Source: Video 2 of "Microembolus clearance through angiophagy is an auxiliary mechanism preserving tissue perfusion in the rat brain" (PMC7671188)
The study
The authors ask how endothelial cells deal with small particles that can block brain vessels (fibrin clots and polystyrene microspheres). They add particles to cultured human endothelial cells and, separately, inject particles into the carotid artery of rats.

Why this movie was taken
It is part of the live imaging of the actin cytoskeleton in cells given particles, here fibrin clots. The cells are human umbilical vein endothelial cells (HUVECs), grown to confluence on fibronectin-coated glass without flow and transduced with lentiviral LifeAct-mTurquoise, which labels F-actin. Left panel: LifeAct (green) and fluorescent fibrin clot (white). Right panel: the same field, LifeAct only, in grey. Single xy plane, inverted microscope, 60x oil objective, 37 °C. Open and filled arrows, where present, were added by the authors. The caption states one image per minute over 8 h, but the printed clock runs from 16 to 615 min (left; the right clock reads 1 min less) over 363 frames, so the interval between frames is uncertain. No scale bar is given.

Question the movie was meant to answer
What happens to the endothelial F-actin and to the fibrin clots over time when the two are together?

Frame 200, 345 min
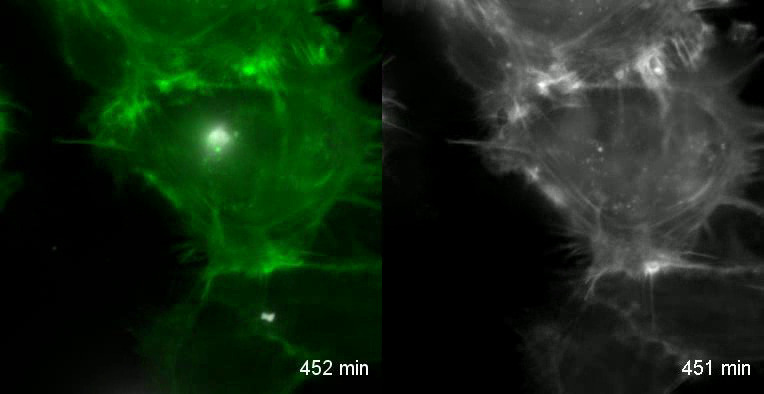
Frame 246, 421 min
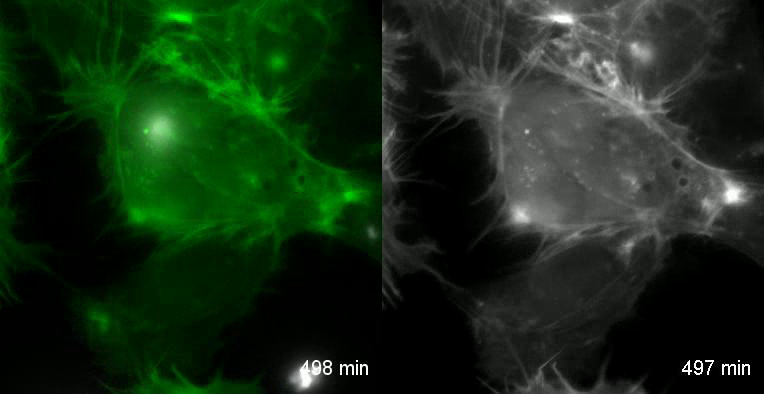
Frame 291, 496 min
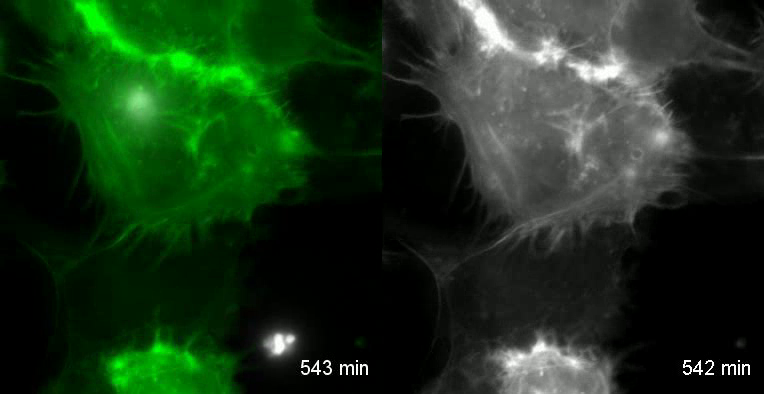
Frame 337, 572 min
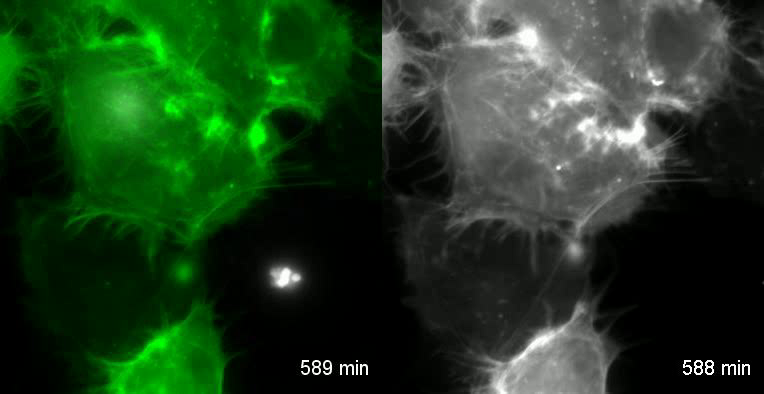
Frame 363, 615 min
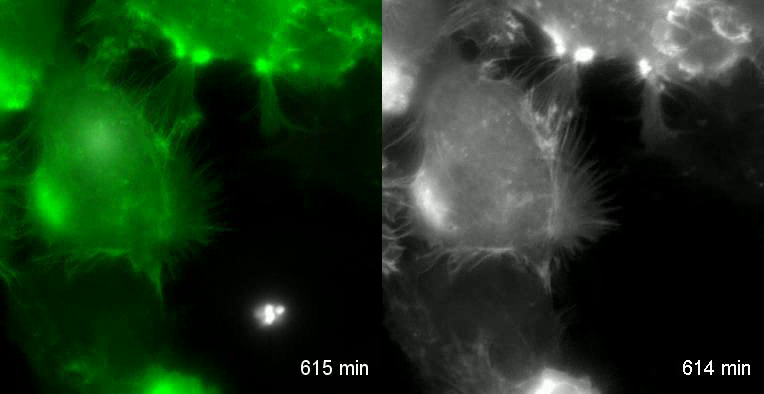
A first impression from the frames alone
Recurrent actin flares on clot-free vesicle-like holes. Seen: LifeAct rings flash for a few minutes at about 472 to 496, 530 to 543 and 549 to 577 min, with dark holes of similar size between flares. At 479 min it is a clear ring, at 497 min several dark holes lie together, and at 551 min a solid bright blob abuts a ring. Established: actin flashes are reported on macrophage phagosomes. Inference: endothelial vesicles, perhaps macropinosomes, may repeatedly gain and lose actin; the blob-ring pair may be an asymmetric flash or two vesicles. The cell's clot shows no such ring.

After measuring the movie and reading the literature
Actin flashes repeatedly on one endothelial vesicle
In one human vein endothelial cell, small dark vesicle-like bodies briefly gain and lose a bright actin shell, and the one body that could be followed best appears to do so at least twice within six minutes and perhaps a third time.

Two limits come first. No membrane or fluid marker exists, so 'vesicle' and 'macropinosome' are inferences. Recurrence on the same body is supported for one hole in one cell.

Late in the movie, one end of a clot-bearing endothelial cell contains small round dark bodies. Every few minutes one is outlined by a brilliant F-actin ring, sometimes becoming a solid spot, and then is dark again. The first reader's observation is real.

The key question was whether one body flares more than once. I followed one hole from 529 to 552 min. Its rim rose from background level to 2.13 times background at 534 min, fell to 0.84 by 538 min with the hole plainly visible, rose to 1.50 at 539, and was dark again at 540. A separate detector found the dark hole at the tracked position before, between and after these two flares. A third flare followed at 549-551 min (1.93, 1.69, 1.46), but the detector lost the hole during 542-545 min, so that link rests on my eye. It also reported another dark spot about 10 px away during both earlier flares, possibly a filter side lobe. Moving the same path elsewhere gave three excursions in 0 of 121 copies and two in 5 of 121, so three flares stand out more than two do.

The 'blob abutting a ring' at 551 min is followed by two adjacent holes. The lower then flares while the upper is dark, and the upper flares later. Two vesicles in different states explain this better than one lopsided flash; fission is possible. Out-of-step neighbours argue against a cell-wide wave, and a sharp hole just before and after a ring argues against focus.

The tracked hole has almost no clot fluorescence, and the clot has no actin rim in 18 of 18 sampled frames, though only one plane was imaged. The first large ring, at 473-481 min, may be a surface cup.

Video 1 gave no match, but it was sampled every 2 min. A single possible flash lies near another cell here. Any link to clot uptake is untested.

The source paper does not report the flares in the passages, Figs 1, 2 and S2 examined. The nearest paper opened reports repeated actin flashes on macrophage phagosomes and cites the same in epithelial cells; newborn macropinosomes wear a single transient coat. What remains new is small: recurrence on an apparently empty endothelial vesicle. Fast stacks with a fluid dye would decide it.

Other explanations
1. Different vesicles, each coated once (the single coat of newborn macropinosomes). For: 1-min sampling, hand-seeded track, several holes, alternative dark spots about 10 px off at f283 and f288. Against: hole found at the H1 position just before and after flares 1 and 2. About 20%.
2. Surface cups, circular ruffles or folds seen end on. For: ruffling nearby; the f222-230 ring is large and irregular. Against: later holes stay round and dark without actin for minutes. About 10% for later events, perhaps 40% for f222-230.
3. Weibel-Palade body exocytosis rings (PMC8794916, HUVEC with LifeAct). Against: described at fusion sites after histamine; here no stimulus, and a dark hole precedes and outlasts the ring. About 5%.
4. Focus or z movement. Against: hole sharp without a ring one frame before and after f288. About 3%.
5. Cell-wide actin wave. Against: adjacent holes out of step. About 5%.
6. Splice or display artefact: black frames f166-168 are far away and no repeated frame lies in this segment. <1%.
7. Contaminant organism in the holes: no sign, cannot be excluded without a marker. About 2%.
Percentages are separate judgements and overlap.

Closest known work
PMC2920849 (passages read), nearest: Cryptococcus phagosomes in macrophages undergo repeated actin 'flashes' (median three in 18 h, some 20-30), Arp2/3-dependent. Same: transient actin cage recurring on one compartment. Differs: professional phagocyte, particulate cargo. It cites Yam & Theriot 2004 (repeated cycles on Listeria phagosomes in epithelial cells) and Liebl & Griffiths 2009 (latex beads); originals not available to me, known only through this paper.
PMC8590015 (passages read): newborn macropinosomes in RPE1 cells wear a transient LifeAct coat, are squeezed and escape through gaps. Same: cargo-free ring. Differs: a single peak near formation; recurrence not described in passages read.
PMC8794916 (passages read): LifeAct rings on fusing Weibel-Palade bodies in HUVEC after histamine; different organelle and trigger.
PMC4179697 (passages read): macropinosome review, no recurrent coat in passages read.
PMC5056443 (abstract only; a check returned no match): actin cycling on mitochondria.
Left as new: recurrence on an apparently cargo-free vesicle in an endothelial cell, 1 hole in 1 cell.

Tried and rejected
Ring-template detector: recovered rings at f224, f283, f288, but most of its 27 hits were filopodia; counts not used. Transient-blob detectors: recovered known flares with many false hits; used for candidates only, not rates. f83-86 and f3-4 transients did not look like rings on holes. Pixel calibration with the microsphere failed. Independent hole tracking confirmed both sides of flares 1 and 2 but not continuity to flare 3, so 'three flares in 17 minutes' was narrowed to two, perhaps three. Periodicity not claimed.

